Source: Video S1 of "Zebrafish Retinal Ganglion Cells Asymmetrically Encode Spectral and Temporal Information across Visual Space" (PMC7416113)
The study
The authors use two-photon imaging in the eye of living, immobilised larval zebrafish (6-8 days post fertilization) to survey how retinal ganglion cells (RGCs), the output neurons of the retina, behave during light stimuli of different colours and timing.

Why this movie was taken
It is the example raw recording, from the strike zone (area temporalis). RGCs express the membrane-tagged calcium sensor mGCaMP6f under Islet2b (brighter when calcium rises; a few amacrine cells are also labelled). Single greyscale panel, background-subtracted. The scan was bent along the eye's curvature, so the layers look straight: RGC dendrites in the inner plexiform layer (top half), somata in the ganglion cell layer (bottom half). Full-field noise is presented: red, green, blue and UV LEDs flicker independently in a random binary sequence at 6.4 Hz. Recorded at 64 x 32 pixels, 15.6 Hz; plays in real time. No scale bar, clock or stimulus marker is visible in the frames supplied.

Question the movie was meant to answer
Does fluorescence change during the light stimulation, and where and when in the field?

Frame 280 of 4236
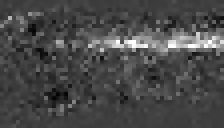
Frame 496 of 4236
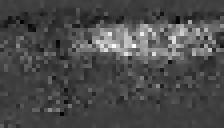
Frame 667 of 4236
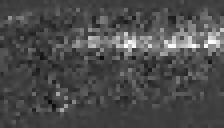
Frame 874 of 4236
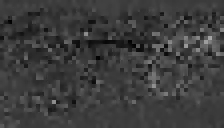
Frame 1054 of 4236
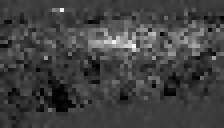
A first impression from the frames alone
Two forms of dendritic response: a thin stratum and a thick band. Seen: at 280, 484 and 667 (and later at 3088 and 3934) a thin line dominates the rise. At 496 and 1054 calcium is spread over a much thicker band in which that line is not uniformly the maximum. Only 12 frames (about 0.8 s) separate the thin form at 484 from the thick one at 496. Inference: LED sequences may switch between two overlapping dendritic populations, or inhibition may confine the thin form and be lifted in the thick one. Confound: the outermost margin is dark at 496 and 1054, so an axial or inward shift could blur the line.

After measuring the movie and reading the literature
Layered nerve-fibre responses vary from thin to thick
In one recording of a living fish retina, a thin sheet of nerve-cell branches and the tissue just above and below it brighten together in varying proportions, so a response can look like a thin line or a thick band; overlapping layers with partly different signals explain this best, but their colour tuning could not be tested.

Two things the finding needs could not be tested: whether thin and thick components have different LED kernels (no LED sequence, and sampling every half second), and whether inhibition matters (no block). What follows concerns one scan.

Responses of different thickness are present. At 281, 481, 665 and 3089 the rise is a line 3-4 rows deep; at 497 and 1089 it is 7-8 rows deep. Between sampled frames 489 and 497 the line dims slightly while the tissue around it brightens. The excess above the line exceeds three noise SD in 19 of 20 thick frames outside the 1030-1250 motion epoch. Thickness does not follow brightness, which excludes display saturation.

"Two forms" is too strong. The flank-to-line ratio over 139 active frames is one skewed hump, and a shared mode carries 86% of depth variance. The cited thick frames are not extreme: 497 is at the 79th percentile, 1057 at the 57th, and 1049-1089 lie in an unstable epoch. Fifteen of 20 thick frames are in the first half.

Movement remains the main rival. Simulated blur also makes flanks and a larger integral, so neither is proof. In a direct contest on held-out templates, a thin-plus-thick mixture beats a blurred, shifted line in 15 of 16 testable thick frames within the responding patch, but in 12 of 16 over the whole field, and by small margins at 497 and 1089. Motion-like modes predict 24% of the thick residual. Averaged over time the flank signal continues into left columns where the line is weak, beyond what simulated movement gave, yet in single thick frames that holds in only 13 of 20.

The best account, at about 0.65, is overlapping strata with mostly common and partly separate drive. That these are different cells is inferred: in the paper's single-cell recordings dendrites and soma usually agree (Figure S2). A thin-before-thick tendency failed a symmetric test. Switching by inhibition is untested.

The source paper supplies the ingredients. Figure S1I, apparently this field, shows a bright core within a thicker band; Figure 1H gives unlike kernels at different depths; Figures 6, 7 and S6 show narrow and diffuse strike-zone cells. Other opened papers concern bipolar or amacrine layers. What is left is the moment-to-moment change in thickness, an expected consequence of such mixtures: real, modest and unreplicated.

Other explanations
1. Displacement, defocus or blur as main cause: about 0.2; a contribution in some frames is likely. For: dark outer rim at 497; line texture matches less well in thick frames (best r 0.40 v 0.59; apparent shift within one row 57% v 88%); one-dimensional blurred-thin profiles fit well (R2 0.81-0.94); simulated blur also makes two flanking bands and a larger thick/thin integral (1.57 v real 1.33); outside-layer pixels predict 38% of the thick residual. Against: the head-to-head test above; motion-like modes predict 24%, neural signal included, and reliability stays 0.84 after removal; rim usually brighter with thickness, rho 0.51; blur fits need gain 1.65-2.4 in five of six frames, though only 1.1 at 1057, and 1.23-1.77 with local templates; simulated left-edge correlation at most 0.21 v 0.45.
2. Inhibition confines the thin form and is lifted in the thick: about 0.1, untested; the continuum does not favour a switch.
3. Thickness as delayed flank response of one population: about 0.1. A threshold tally of 9 thin-to-thick v 1 thick-to-thin vanished in a symmetric test (27 of 56 rising, p 0.67); lag asymmetry 0.08, CI -0.05 to 0.22, but the end stretch alone gave 0.13, CI 0.01 to 0.26.
4. Noise or saturation: under 0.02.
Rivals can coexist; figures need not sum to one.

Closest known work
Nearest: PMC7416113 (source, opened in passages): same scan, coexisting narrow and diffuse RGCs and depth-dependent kernels; left as new is only the frame-by-frame change in depth profile in one scan. 
PMC8669161 (passages read): zebrafish bipolar terminals, spectral and temporal types by depth; presynaptic. 
PMC7619013 (passages read): amacrine responses in two bands; amacrine block changes bipolar gain and synchrony; RGC response thickness not measured in passages read. 
PMC7064538 (passages read): mouse vertical IPL slices, depth-graded glutamate speed. 
PMC4848346 (passages read): zebrafish bipolar sustained/transient signals by layer and amacrine control. 
Six searches showed no paper on thin/thick alternation; searches cover titles and abstracts only.

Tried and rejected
Discrete two-state response. Thin-leads-thick kinetics. Flanking pattern or larger integral as proof against blur (simulation reproduces both). Clipping. Kernels: cannot be run. Repeat in other movies: mmc3, mmc5 too coarse.

